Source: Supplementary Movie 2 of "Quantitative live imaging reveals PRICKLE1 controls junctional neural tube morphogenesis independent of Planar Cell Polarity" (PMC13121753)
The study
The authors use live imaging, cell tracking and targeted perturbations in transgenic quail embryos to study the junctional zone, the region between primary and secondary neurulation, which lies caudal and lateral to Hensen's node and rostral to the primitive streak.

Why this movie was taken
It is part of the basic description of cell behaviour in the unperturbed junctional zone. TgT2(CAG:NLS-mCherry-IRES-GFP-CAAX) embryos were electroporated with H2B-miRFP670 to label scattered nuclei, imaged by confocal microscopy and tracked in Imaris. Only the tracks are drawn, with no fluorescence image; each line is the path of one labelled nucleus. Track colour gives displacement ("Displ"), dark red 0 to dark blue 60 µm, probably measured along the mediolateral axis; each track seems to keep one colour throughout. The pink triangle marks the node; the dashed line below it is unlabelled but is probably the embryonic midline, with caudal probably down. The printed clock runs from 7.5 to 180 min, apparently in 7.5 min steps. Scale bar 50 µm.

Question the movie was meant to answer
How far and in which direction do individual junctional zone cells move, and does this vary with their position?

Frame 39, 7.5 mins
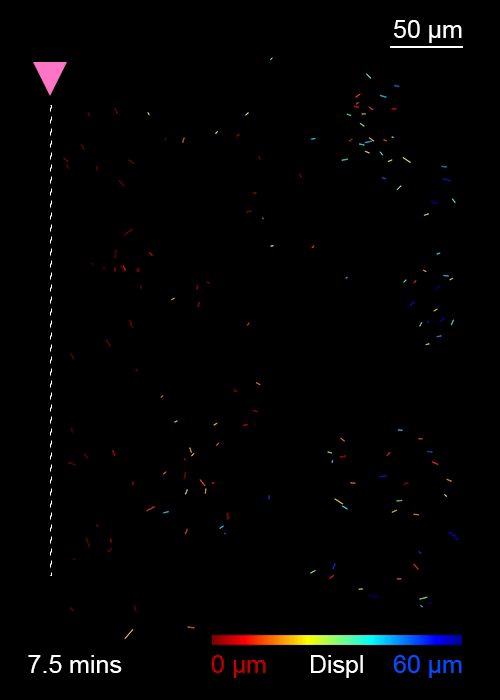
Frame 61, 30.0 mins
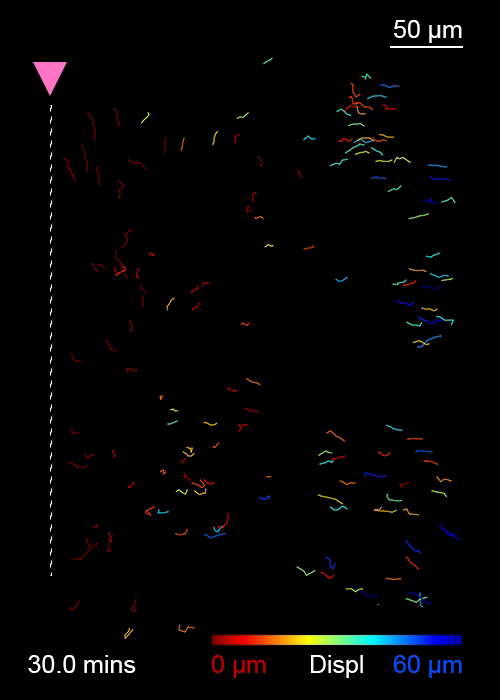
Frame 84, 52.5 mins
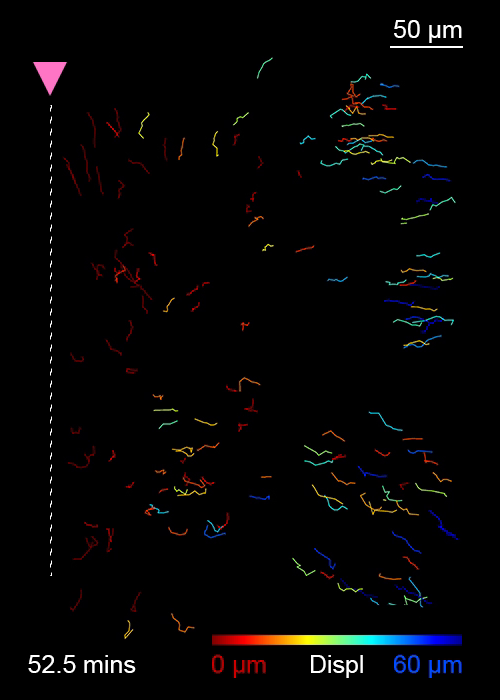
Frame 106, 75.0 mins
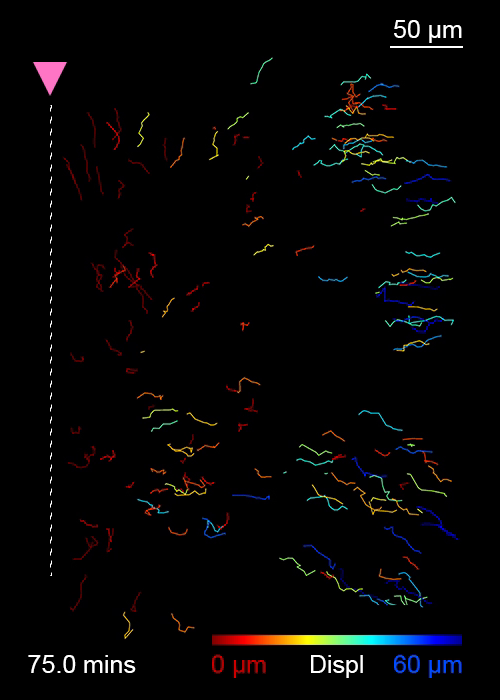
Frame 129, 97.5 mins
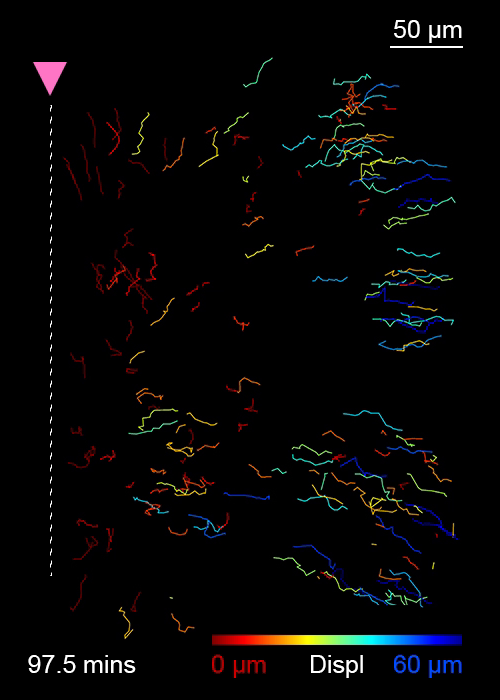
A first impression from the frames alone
Paths from both sides slant toward a line beside the midline rather than onto it. Seen: the medial-most cells run caudally and edge away from the midline during the first 50 min. Intermediate cells run caudally and toward the midline, especially after about 75 min. By eye, the two sets slant toward a parasagittal strip a few tens of micrometres from the dashed line. Inference: the local target of movement may be a paired strip beside the node/streak border, such as a site of ingression, cell packing or a fold. The midline itself would then not be the sink. The two sets are partly offset in time, so the strip is built from successive behaviours and they may never have met. Alternatives are a misplaced dashed line, or flow around a wide regressing node that pushes medial cells aside.

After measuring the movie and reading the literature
Off-midline target is probably a misplaced dashed line
In one quail embryo, cell paths behind the node lean from both sides toward a line about 35 µm from the movie's dashed line, but the paper's figure of what appear to be the same tracks draws the midline about there, so the cells are probably converging on the ordinary midline.

What cannot be tested comes first. The movie has no fluorescence, shows one side of one embryo, and does not give depth, so the anatomical midline and the layer of each cell are unknown here.

What is seen: behind the node two groups of labelled nuclei lean toward one another. Six tracks nearest the dashed line run caudally and slightly outward early in the movie, and four farther tracks run caudally and inward. The outward group is weak: 4 of 6 lie within 13 degrees of the dash, and all early near-node medial cells pooled give +2 degrees [-21,+15]. Over the whole field, mediolateral velocity is outward closest to the dash (19 pseudo-tracks), changes sign about 50 px (~35 µm) out, and is inward beyond; the middle zone is flat.

Is that line a strip beside the midline, or the midline? Fig. 1e shows what appear to be the same tracks at 180 min with the node triangle and dash moved toward the cells. Four shared landmarks, registered by eye, put the figure's midline 47-52 px from the movie's, near the velocity sign change. Other scale choices from the same panel give 40-75 px, so this is approximate. Four of the six outward tracks begin beyond the figure's midline and are missing from the figure. The simplest reading is that they are cells of the other side, converging normally. Two of six begin on the near side and are not explained this way.

In two-sided transverse views, wild-type S5 and control S6 each reverse direction once; paired sinks beside a midline would reverse three times. Both pool all rostrocaudal levels and could hide a local effect. The S5 reversal is also off the centre of the track field. The frontal control in S4 shows early outward, then inward motion 40-70 µm from its line, as the finding would predict, but its knockdown panel shows a similar outward shift over most of its front half, so drift cannot be excluded.

The paper's other data favour one midline sink: SLUG-positive cells end in one peak (90 cells, 4 embryos) and the fibronectin gap is one zone; mean displacement falls to about +2 µm near the midline and no bin is negative. The nearest independent paper opened, PMC8260230, likewise describes convergence on the chick streak.

Caudal motion near the node fits node regression, as inference. I judge the off-midline target an annotation artefact at about 75% and a true paired strip at about 6%. Nothing biological is left as new.

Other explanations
1. Real paired parasagittal sink, ~6%. For: sign change off the movie's dash; S5 and S6 pool all AP levels and could dilute it. Against: figure midline lies on the 'strip'; single reversal in 2 of 2 two-sided movies; SLUG+ cells form one peak at the midline, n=90 cells from 4 embryos (Fig. 4c,d).
2. Flow around, or carriage by, a regressing node, ~10% as cause of the outward slant; it plausibly explains the caudal component (2-3 µm/step; inference). Against as sole cause: cells far behind the node next to the dash also move outward (+0.75 [0.36,1.28], 13 pseudo-tracks).
3. Ingressed cells moving laterally in the deep layer, ~5%. S5 deep cells show no clear two-sided divergence, but identity of the outward cells is untested.
4. Noise, edge selection, dash tilt or drift, ~4% as main cause. A 10 deg tilt would cancel 4 of 6 slants; pooled early heading is not different from zero. Rigid drift alone is disfavoured: lateral cells at the same level moved inward fastest (-1.7) while medial ones moved outward. S4 knockdown does show a near-uniform early outward shift over its front half, so residual drift occurs in this dataset.

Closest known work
PMC13121753 (source; passages and figures opened): nearest. Same: lateral-to-medial convergence and medial ingression with one midline sink. Different: its Fig. 1e midline is ~32-36 µm from the movie's dash. PMC8260230 (opened in passages): chick epiblast converges to the primitive streak with graded speed and limited ingression of anterior streak cells; same single sink, different stage and region. PMC7511600 (opening only): flow to the midline, ingression, outward migration. Left as new: nothing biological; only the discrepancy between movie and figure annotation. The search was short (5 queries).

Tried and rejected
Matching Movie 2 to S5 segments for depth: best 0.177 vs median 0.12, several unrelated offsets alike, rejected. Rescaling to 1.69 px/µm assumed the movie's dash was the figure's midline; abandoned after a check. S4 as frontal replicate: few cells near its line and probable residual drift; its control shows early outward then late inward motion at 40-70 µm (+0.66±0.28, +0.69±0.25; later -0.65±0.25), which resembles the finding but cannot be separated from drift. Pseudo-tracks are fragments (604 from 2109 segments), so intervals are approximate. A bootstrap of the S5 crossing by AP level was not possible: that view has no AP coordinate.

